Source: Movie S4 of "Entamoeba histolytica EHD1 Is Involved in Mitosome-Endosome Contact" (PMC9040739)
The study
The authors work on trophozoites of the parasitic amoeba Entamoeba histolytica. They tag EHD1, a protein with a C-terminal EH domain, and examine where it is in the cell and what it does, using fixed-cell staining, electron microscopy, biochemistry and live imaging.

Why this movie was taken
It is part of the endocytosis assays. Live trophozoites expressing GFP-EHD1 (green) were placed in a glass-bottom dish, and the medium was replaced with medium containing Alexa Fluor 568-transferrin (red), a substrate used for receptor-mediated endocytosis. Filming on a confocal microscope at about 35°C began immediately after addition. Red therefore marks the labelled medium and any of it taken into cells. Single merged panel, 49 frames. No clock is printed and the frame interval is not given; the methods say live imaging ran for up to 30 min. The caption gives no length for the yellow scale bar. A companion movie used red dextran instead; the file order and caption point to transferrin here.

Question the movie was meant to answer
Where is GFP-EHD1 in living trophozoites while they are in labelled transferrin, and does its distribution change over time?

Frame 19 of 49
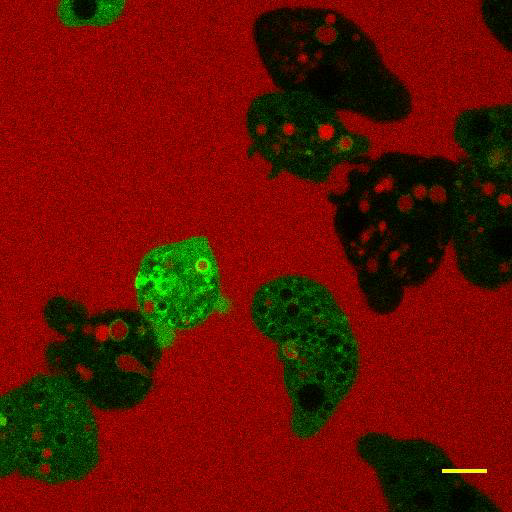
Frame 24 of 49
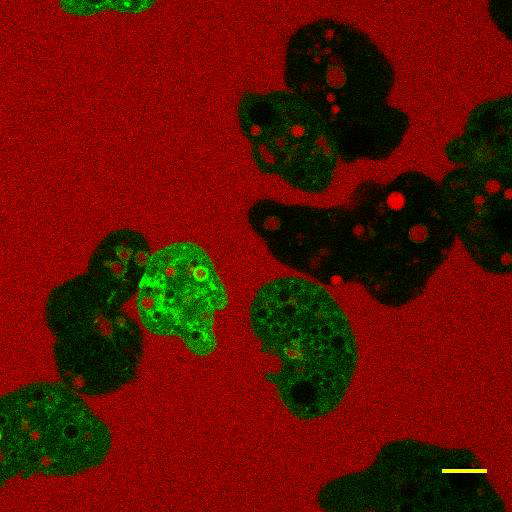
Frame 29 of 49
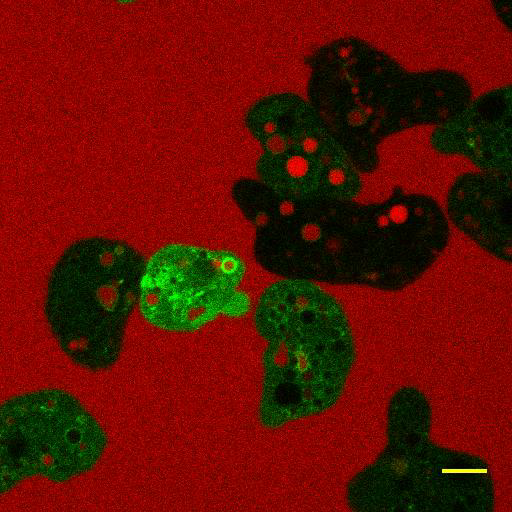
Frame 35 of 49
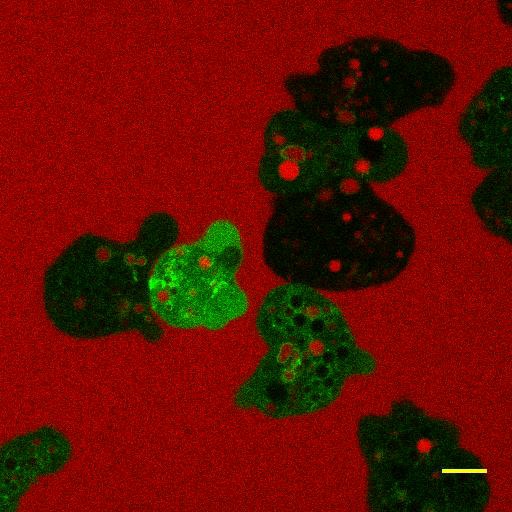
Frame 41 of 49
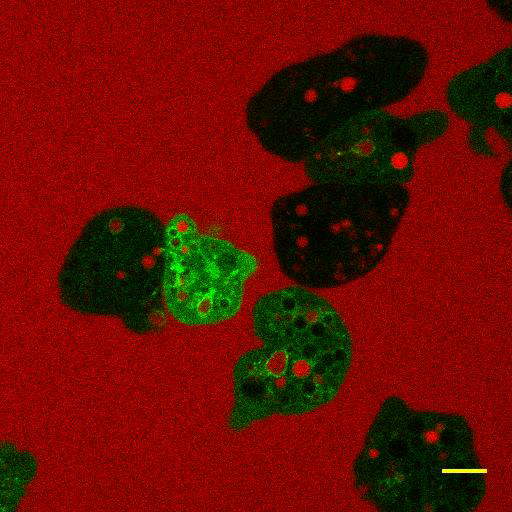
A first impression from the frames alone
EHD1 joins macropinosomes only after a bare interval, not at the cup. Seen: two compartments can be followed from open cup to coat. Both stay bare for several frames after lying inside the cell outline, then gain a partial rim that becomes a more continuous ring. Open cups show no clear EHD1 enrichment. Inference: recruitment depends on a post-closure maturation signal such as a lipid or Rab switch, which would separate EHD1 from cup closure in this pathway. One optical plane cannot prove when the cups sealed, and the frame interval is unknown.

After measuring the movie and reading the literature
EHD1 coats swallowed-fluid compartments after a bare interval
In three swallowed-fluid compartments followed in this amoeba, each looked bare of the protein EHD1 for several movie frames after it appeared internal and then gained a ring of it, which the source paper already reports in words.

What cannot be settled first: these are single-plane movies with no clock, sealing dye, or lipid or Rab marker. When a pocket seals, and what recruits EHD1, are untested.

Entamoeba histolytica takes in fluid through large cups that become internal vacuoles. The question was whether GFP-EHD1 sits on the cup or joins later. In 3 of 3 pockets followed, in three cells, it joined later. They were chosen because they became coated, so this is a sequence, not a frequency.

In the central vacuolated cell a cup is open in frames 22-25 and separate in this plane by 27. Its rim is no brighter than cytoplasm until about 32, half covered at 35 and a complete ring at 38, mostly 1.8-1.9 times cytoplasm later, with a dip to 1.45 at 40. In the top cell the pocket is internal at 21, bare through 28, partly rimmed from 29, with a dip at 32, and fully ringed at 39; frames 35-36 could not be measured. The dextran movie gives one more: internal at 24, bare to 33, covered by 36.

Random cytoplasmic discs set the limits. The central ring exceeds them. The top ring exceeds them on coverage in 5 of 5 frames but on mean intensity in only 3 of 5. Early partial rims lie within noise. A coated companion was detected while the central pocket was bare, so the measure works.

Some evidence goes the other way. Cup enrichment was measured in one cup only; its membrane was not enriched, but nearby cytoplasm was brighter. In the dextran movie green spots lie under one cup and a patch lies between another pocket and the surface. The central pocket stays teardrop-shaped and shrinks in section at 26-30, so an out-of-plane connection is possible. Its coat appears as a bright EHD1 strand and coated companion touch it, so transfer or fusion may contribute there.

The interpretation is therefore only partly supported. A lipid switch would suit the reported preference for PI(3,5)P2 and PI(4,5)P2 and delayed PI(3,5)P2 in Dictyostelium, but is inference.

The paper already reports the delay, citing this movie; its Fig 8B shows only stills. Its Discussion leans toward closure and scission. Phafin2 work shows the sealing assay that would decide it. What remains new is the measured lag in three pockets.

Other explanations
1) Pocket still connected out of plane, EHD1 arriving at closure or scission (the authors' reading). For: single plane; central pocket teardrop-shaped at 28-29, area falling 242 to 149 px over 26-30; S3 patch between a pocket and the surface at 37-38. Against: no red neck visible in plane; pocket lies deeper by 33. About 30%.
2) Coat delivered by contact or fusion with an already coated endosome. For: in 1 of 3 pockets (central) a bright EHD1 strand and coated companion touch it at 33-36 as the rim appears; companion area falls 131 to 38 px (33-35) and the pocket jumps 237 to 407 px (39-40). Against: fall and jump are not simultaneous and may be focus changes; no coated partner seen at onset in the top cell. About 25% as contributor in the central cell, low as a general rule.
3) Focus or geometry hides the early rim. For: medium near the cell edge lowers early ring values, especially S3 (0.39-0.6); the S3 pocket's size jumps after 36 (17-108 px), so it moves through focus. Against: coverage 0 over many successive frames while a coated companion in the same plane of the central cell is detected. About 10-15%.
4) Noise: rejected for the full rings on coverage; not rejected for partial-rim onset.

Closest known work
Nearest: PMC9040739 (source; passages opened): same observation, same movie; differs in placing it at closure/scission and giving no measured lag. Left as new: frame counts and rim values for three pockets only.
PMC8590015 (passages opened): human Phafin2 arrives directly after sealing, shown by a pH-quench assay, and is therefore judged not directly involved in scission; RAB5, RAB31 and SNX5 come after its first pulse. Same logic, different protein and organism.
PMC10309190 (passages opened): PI(3,5)P2 reporter on Dictyostelium macropinosomes within 2 min of engulfment; same delayed pattern, no EHD.
PMC2726762 (abstract only): Rab21 on macrophage macropinosomes after PI(4,5)P2 and PI(3,4,5)P3 fall, a minute behind Rab5.
PMC7511005 (only the abstract passage returned): EHD1 recruited from cytoplasm to sorting endosomes through EHD4; not macropinosomes.

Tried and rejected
Tracking first crashed, repeated with separate seeds. The bright red vesicle beside the central pocket was tried as a bare control and failed: rim 1.2-1.6, raised by vesicular and coated material around it, so a rim of that size is not proof of a coat. The tracker for the large bare vesicle in the top cell returned nothing. The second S3 pocket lost tracking after 38; rim 0.34-1.07 with coverage up to 0.25, not used. The S3 ring at 58-61 (rim 3.6-4.2) is a positive control only; its identity with the measured pocket was not tracked. Fusion with the companion as sole coat source is not supported by timing. Frames could not be turned into seconds. Not done: an unbiased count of all pockets, cup measurement in the other two pockets, null discs in S3.

